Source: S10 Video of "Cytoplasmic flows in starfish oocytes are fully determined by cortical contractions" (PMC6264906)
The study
The authors film maturing oocytes of the bat star Patiria miniata (about 180 µm across) during meiosis I, when a surface contraction wave is known to cross the cell. They measure cell shape and internal flow and compare them with a hydrodynamic model.

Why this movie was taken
It is the myosin II inhibition experiment. The oocyte was treated with blebbistatin (300 µM, from 1 h before the maturation hormone 1-methyladenine). Single panel, transmitted light, one 2D slice, no fluorescent label; the grainy contrast inside the cell comes from yolk particles. Red arrows are local flow velocities inside the oocyte, computed by particle image velocimetry (PIV); arrow key 0.20 µm/s. Spurious vectors can occur where contrast is poor. Printed clock runs from 40 to 62 min (zero point not stated); 135 frames, so roughly 10 s apart. Scale bar 25 µm. The frames do not label the animal and vegetal poles.

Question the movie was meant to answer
What do cytoplasmic flow and cell outline do over this period when myosin II is inhibited?

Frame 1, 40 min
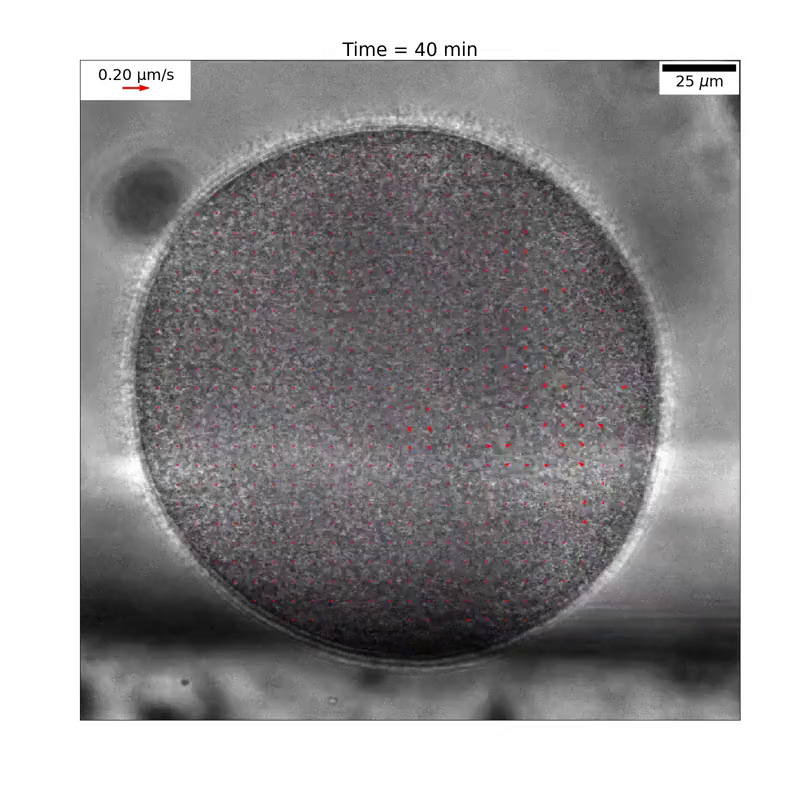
The oocyte is a single, roughly 180 µm cell packed with yolk, enclosed by an actin and myosin II cortex and, outside the membrane, an extracellular coat that shows here as a fuzzy fringe. From other work in starfish, 1-methyladenine activates Cdk1–cyclin B and the nucleus (germinal vesicle) breaks down. As Cdk1 activity later falls, a band of Rho activation travels from the vegetal to the animal pole. Rho recruits and activates cortical myosin II, so the surface contracts in a moving wave. Since the cytoplasm is viscous and nearly incompressible, squeezing the surface should both deform the cell and drive yolk through its interior. Blebbistatin blocks myosin II's force-producing step while probably leaving the upstream signal intact, so the movie tests whether shape change and flow need that contraction.

At 40 min the oocyte is mechanically quiet: its outline is smooth and almost circular, and most flow vectors are little more than dots. The slightly longer ones, clustered on one side of the interior, are still far below the 0.20 µm/s key and form no coherent stream; they may be weak local motion or tracking noise. No intact germinal vesicle is evident in this slice, which fits breakdown but does not prove it. Quiet now could mean either inhibition or a wave not yet due.

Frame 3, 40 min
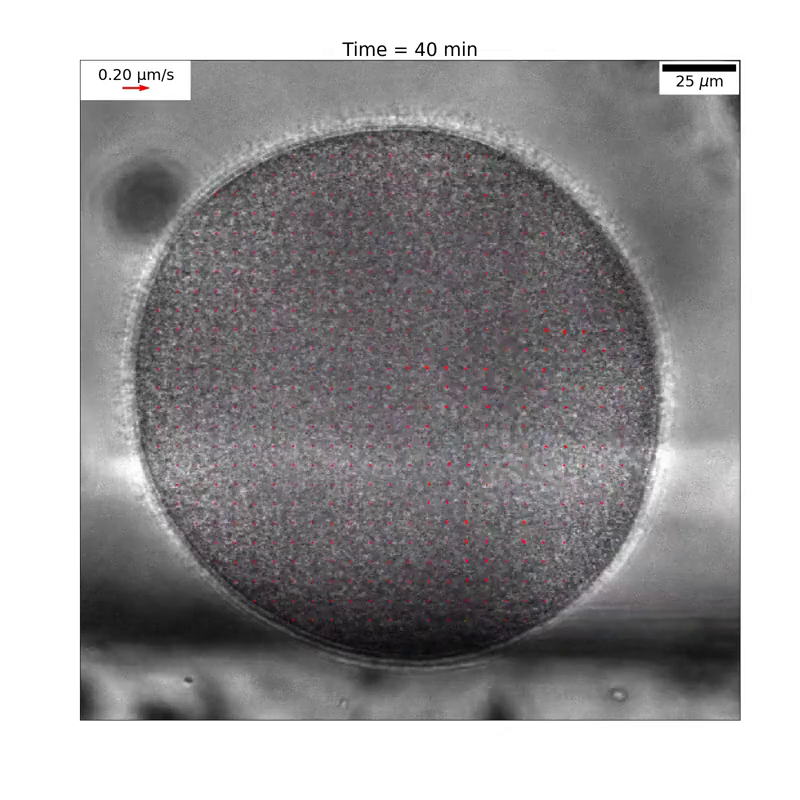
The oocyte stays mechanically quiet over these roughly 20 seconds. Its outline remains smooth and near-circular, and the yolk shows no organised flow. At this scale viscosity overwhelms inertia, so cytoplasm moves only while something pushes it. The near-zero vectors therefore suggest that the cortex is applying little uneven force at this moment, rather than that the yolk is slow to respond.

The slightly longer vectors in one half of the cell do not persist at the same sites. They reappear elsewhere in that half from frame to frame without lining up into a stream, which favours the earlier suggestion of tracking noise, perhaps with small local jostling of yolk, over a sustained current. A contraction wave takes minutes to cross the cell, so this short interval still cannot separate blocked myosin II from a wave that has not yet started.

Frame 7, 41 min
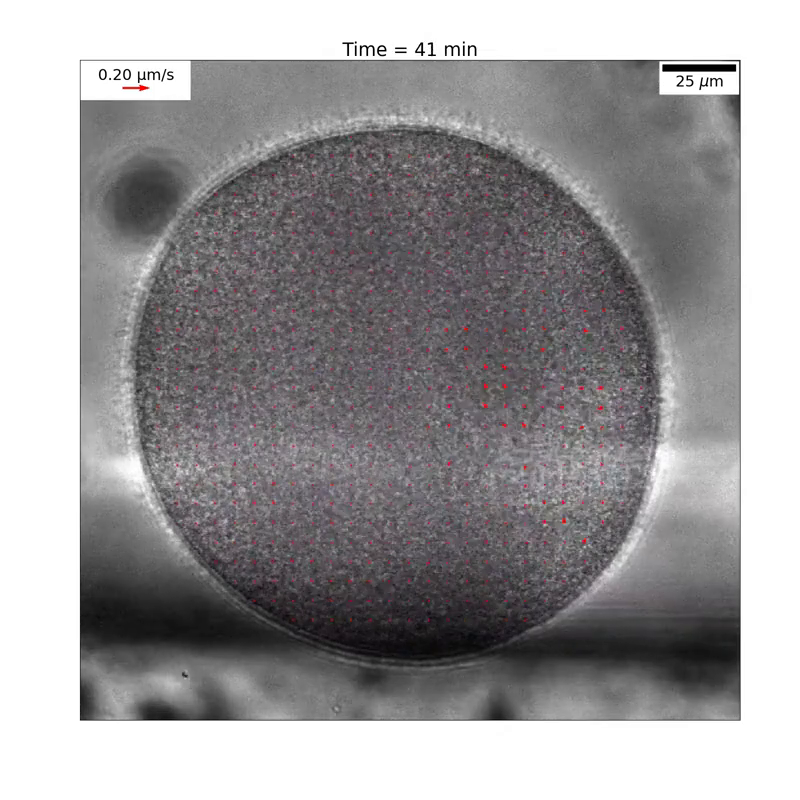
The oocyte remains mechanically quiet into minute 41. Its outline keeps the same smooth, near-circular curve, with no flattening or bulge that would mark uneven cortical tension, and the yolk still has no sustained current. Slightly longer vectors briefly appear over a wider area, including outside the half noted earlier, but they fade by the next frame, about 10 seconds later. A travelling band of contraction should drive flow that persists and shifts gradually over minutes, so this flicker is more likely tracking noise or a tiny displacement of the cell.

By 41 min, some of the longer vectors sit in and around a faint, darker off-centre patch of cytoplasm. The patch may be poorer in yolk, perhaps where germinal vesicle contents mixed in, or simply lower in contrast, which would make tracking there less reliable. The quiet fits blocked myosin II, but the wave may still not be due.

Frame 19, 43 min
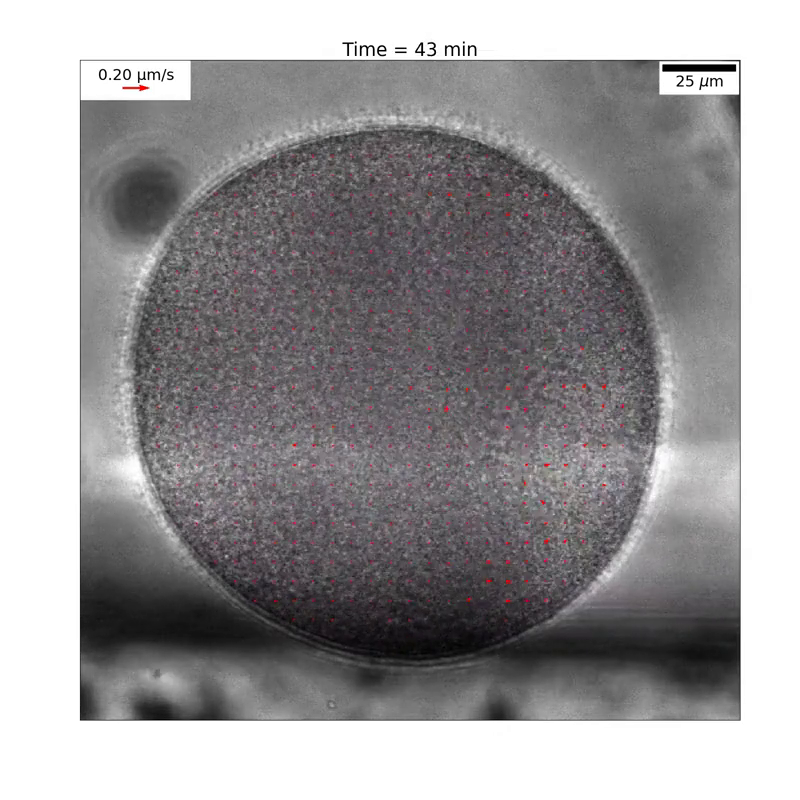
The oocyte stays mechanically quiet for almost two more minutes, with no sign yet that its cortex is squeezing one region harder than another. Its outline remains near-circular, and the yolk forms no lasting stream. Flow at the key speed of 0.20 µm/s would have carried yolk more than 20 µm in this time, yet the cytoplasm's broad texture, including the faint darker patch, stays roughly in place.

The longer vectors still come and go in small clusters, mostly in the same half of the cell. By 43 min many lie outside the darker patch, in brighter yolk and toward the cortex, so low contrast in that patch cannot explain them all. Slight local yolk motion or wider tracking errors remain possible, but no cluster advances like a contraction band. This longer calm fits blocked myosin II, though a wave that is not yet due would look the same.

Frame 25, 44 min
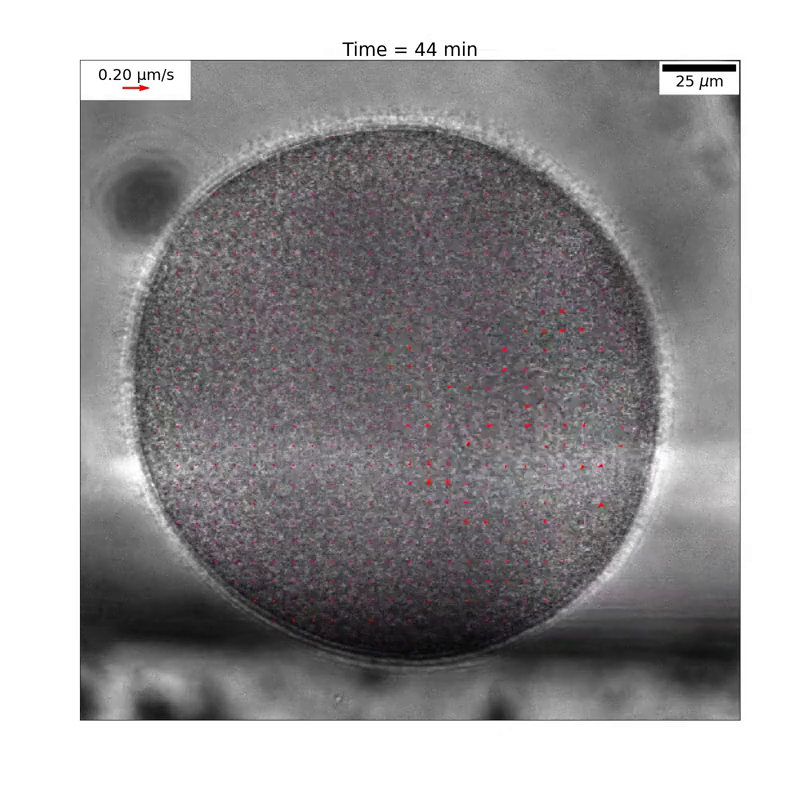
The oocyte stays mechanically quiet for about another minute. Its outline keeps the same near-circular curve, and the yolk has no current that lasts from one frame to the next, so there is still no sign of a contracting band in the cortex.

By 44 min a few longer vectors sit near the cell centre, with others scattered toward the cortex in the same half as before, all still well below 0.20 µm/s. Their pattern argues against bulk streaming. Because the cytoplasm is nearly incompressible, yolk pushed through one region must be replaced from elsewhere, and a cortical squeeze should set up a smooth, cell-wide pattern. Here the patches are isolated, shift within about 10 seconds, and leave the opposite half almost still. Tracking error remains the likelier explanation, although small local yolk movements, or flow out of this slice, cannot be excluded. The calm remains consistent with blocked myosin II, but does not yet prove it.

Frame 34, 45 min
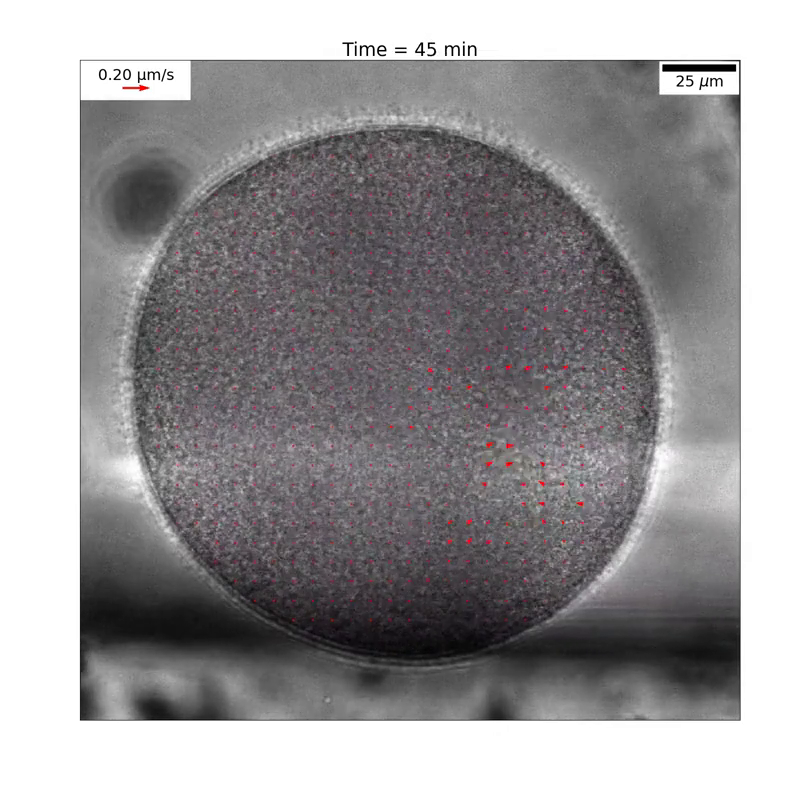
The oocyte remains mechanically quiet through another minute or so: its outline stays near-circular and no stream of yolk builds up. A round shape does not require active myosin II. Passive tension in the actin cortex and membrane, with support from the extracellular coat, could probably hold this viscous cell round, so the outline shows only that no region is visibly squeezing harder than its neighbours.

By 45 min the longer vectors gather between the cell centre and the cortex, again in the same half, but this cluster has not grown steadily: vectors there nearly vanished partway through the interval, then reappeared at different sites. The preferred half persists while the individual patches do not. That suggests a regional difference, perhaps in yolk texture or image contrast, that makes tracking less reliable there, though weak local yolk movement is still possible. Blocked myosin II and a wave not yet due both remain viable.

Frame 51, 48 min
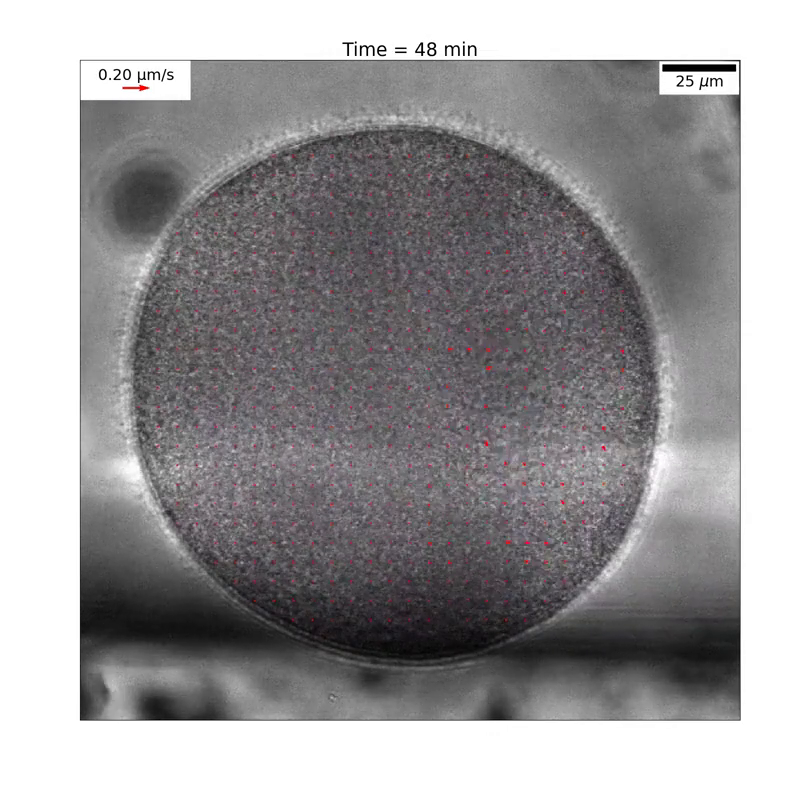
The oocyte stays mechanically quiet for about three more minutes. Its outline still matches the near-circular curve seen at 45 min, and the cluster of longer vectors has thinned rather than grown into a current. At 48 min a few remain in the same half. The longest stands out toward the cortex beside neighbours that barely move. Viscosity couples adjacent cytoplasm, so a real push on the yolk should drag its surroundings along, and such an isolated vector is more likely a tracking error.

The calm also says something about forces other than myosin II. Microtubule motors and actin assembly, neither a direct target of blebbistatin, could in principle stir the cytoplasm, yet here they produce no visible bulk streaming in this slice. The oocyte has now been still for about eight minutes, which modestly strengthens the case for blocked contraction, but with the clock's zero unstated, a later wave is not ruled out.

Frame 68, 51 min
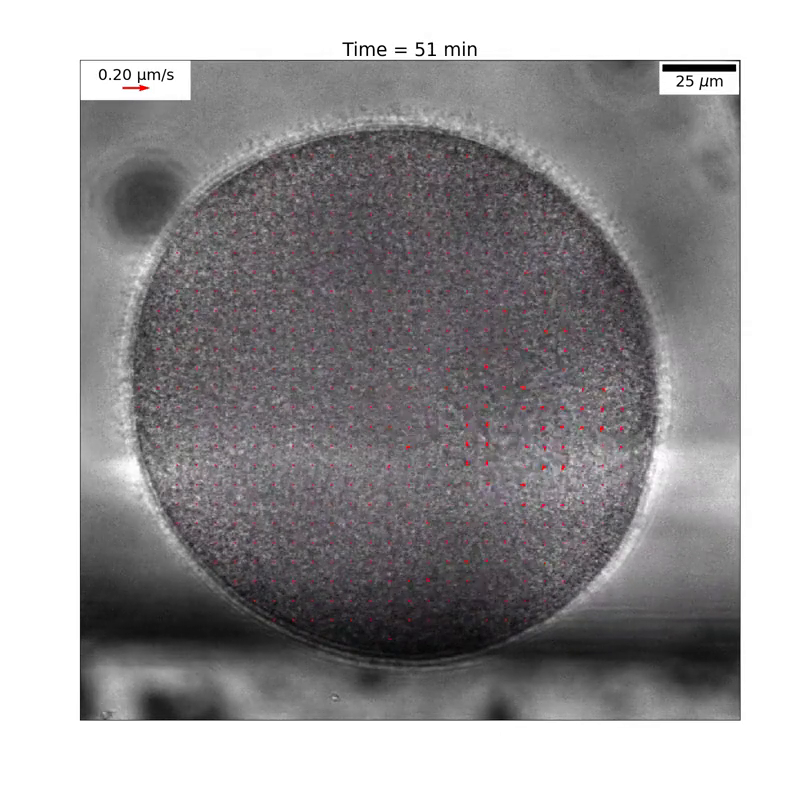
The oocyte is still mechanically quiet at 51 min, about eleven minutes into the record. Its outline keeps the same near-circular curve and no stream of yolk has built up. The nearest thing to a change is a denser cluster of longer vectors between the cell centre and the cortex, in the half that has flickered throughout. The cluster is abrupt rather than the end of a steady rise: over the preceding three minutes, smaller groups appeared and faded at other sites.

This is a place where a starting contraction might first show, so it deserves scrutiny. However, the neighbouring cortex neither flattens nor bulges, the vectors stay well below 0.20 µm/s, and the opposite half shows no matching return flow. Tracking error remains likelier, with weak local yolk movement possible. If a contracting band were starting, this motion should persist and spread along the cortex over the next minutes.

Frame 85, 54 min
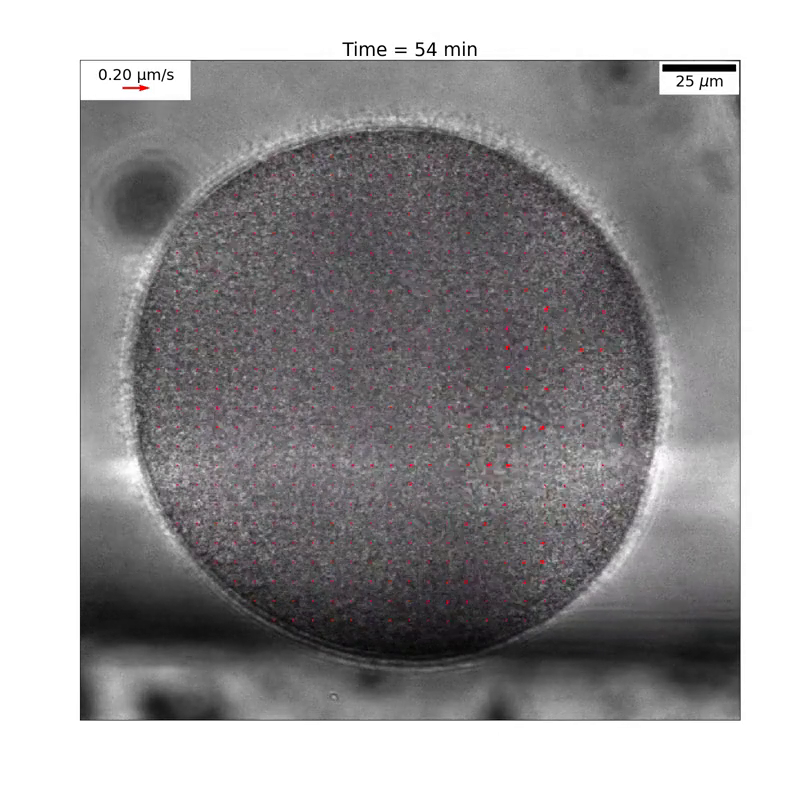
The oocyte has not begun a contraction: the local motion flagged at 51 min failed its test. Most of that cluster faded within about half a minute, and later groups flickered at separate sites between the cell centre and the cortex, some back toward the centre, without spreading along the surface. By 54 min the longer vectors are scattered through the same half, still far below 0.20 µm/s, and the neighbouring cortex keeps its curve. A band of active myosin II should pull on the cortex for minutes and keep yolk moving in a consistent direction, so this episode was more likely tracking error, though weak local jostling is still possible.

The cell has now held its near-circular outline for about fourteen minutes. That further favours blocked contraction, probably with Rho still able to signal upstream, but nothing here reports Rho activity or shows that the wave's normal time has passed.

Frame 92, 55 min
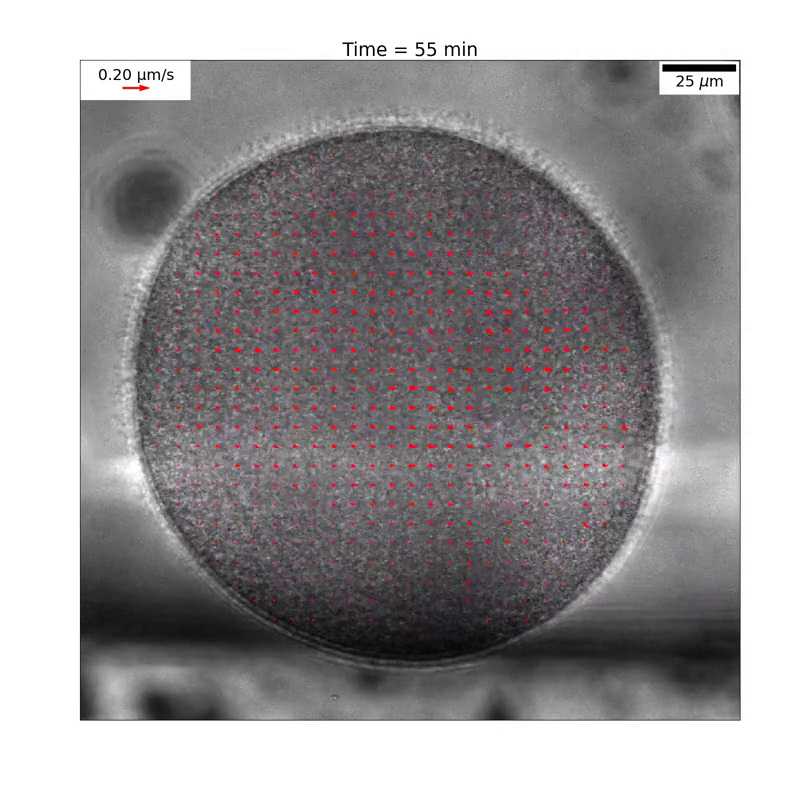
The oocyte's yolk now moves coherently for the first time, toward the cortex of the flicker-prone half. The vectors fill both halves within about 20 to 30 seconds, but the central yolk had been creeping the same way, at roughly 0.02 µm/s, for about a minute. It now moves at about 0.04 µm/s, a fifth of the key.

The outline takes part slightly: relative to its resting position before 54 min, the margin opposite the flicker-prone half has drawn in by about 1 µm, and the margin ahead of the flow has moved out by a little over half a micrometre. The background stays fixed, so the stage has not moved. Yolk beside the flow axis moves less than half as fast as the core, which a rigid drift or roll would not produce, so at least part of this is internal flow.

A weak squeeze starting on the far side, perhaps from myosin II that escaped inhibition, would push yolk this way. If it is a contraction wave, the inward movement should pass to the opposite cortex and the flow should turn around.

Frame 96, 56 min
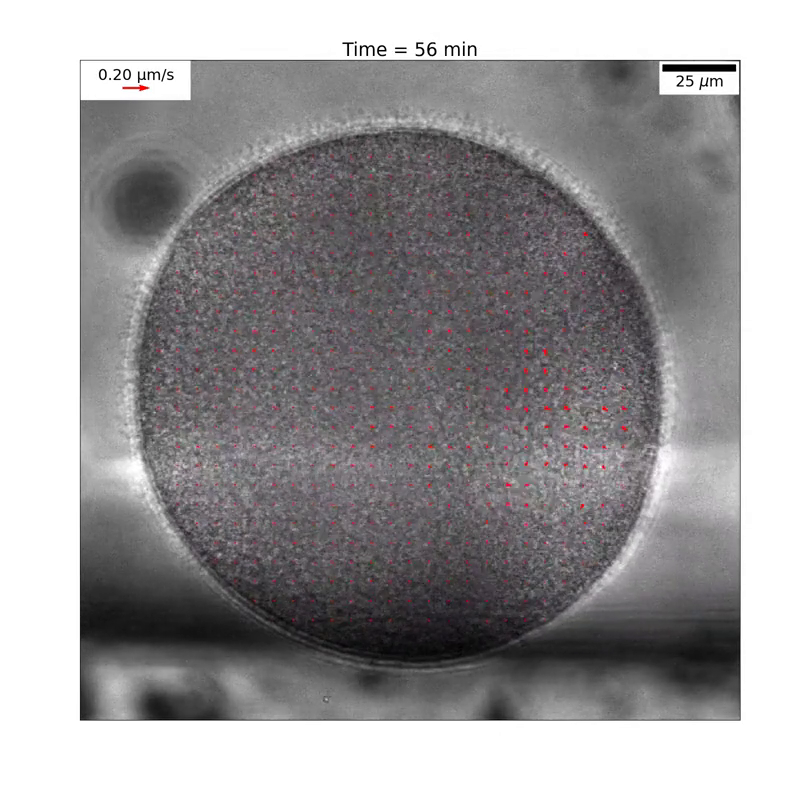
The oocyte's first coherent yolk flow peaks and dies away, leaving the cell nearly still by 56 min. The yolk kept heading toward the flicker-prone cortex throughout, reaching about 0.05 µm/s in the core, a quarter of the key, before it collapsed within about 10 to 20 seconds. Since the creep began near 54 min the core has moved about 3 µm.

The cell has changed shape in step with this. The far margin now sits about 2 µm inward of its resting position and the margin ahead of the flow just over 1 µm outward. The background has not moved, and the core travelled farther than either margin and faster than yolk beside the flow axis. A whole-cell shift may contribute, but drift alone does not account for this pattern.

The far cortex pulling in weakly, probably through residual myosin II, explains both the inward margin and the flow away from it, though nothing here reports myosin activity. The deformation has not sprung back as the flow stopped, so whatever drew that cortex in has not yet let go.

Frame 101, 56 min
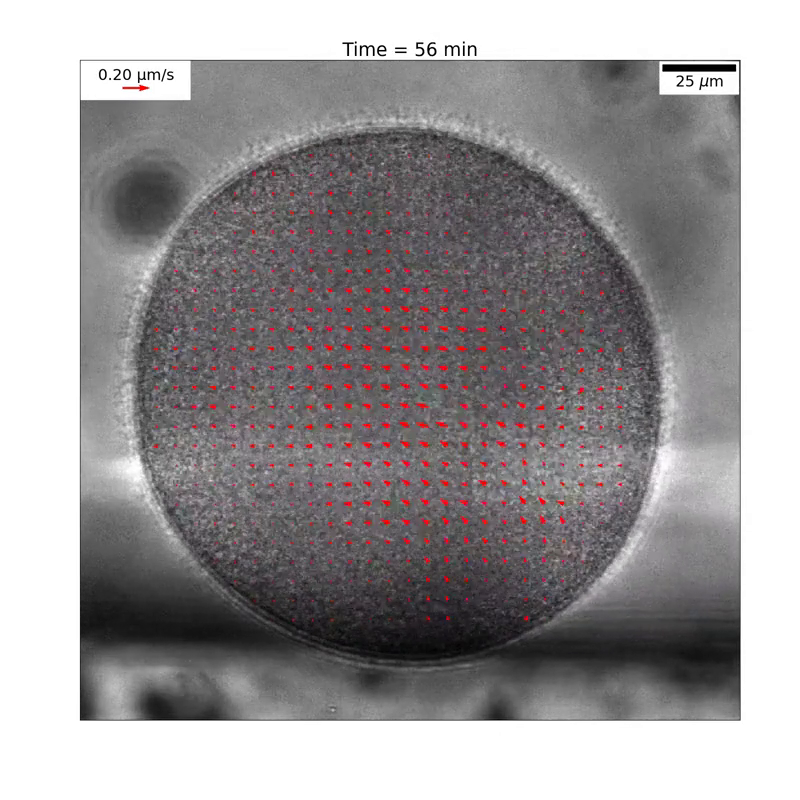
The oocyte's yolk flow reverses. After a pause of roughly 20 seconds near 56 min, the core starts moving back, away from the flicker-prone cortex and toward the far one. It reaches about 0.06 µm/s within some 30 seconds, nearly a third of the key and already faster than the first flow. Yolk beside the flow axis again lags behind the core.

The outline begins to follow: the far margin, drawn in by about 2.4 µm at most, starts to relax outward, and the margin of the flicker-prone half starts back from its slight bulge.

A reversal is hard to explain by a jolt or a steady drift. It fits a squeeze that is easing on the far side while building on the flicker-prone side. In starfish, the contraction band travels from the vegetal pole to the animal pole (PMC5636809), so the order would make the flicker-prone side the animal side. Elastic recoil of the far cortex could also start the return. Recoil alone should fade as the outline regains its resting shape, whereas a new squeeze should carry the flicker-prone margin inward past it.

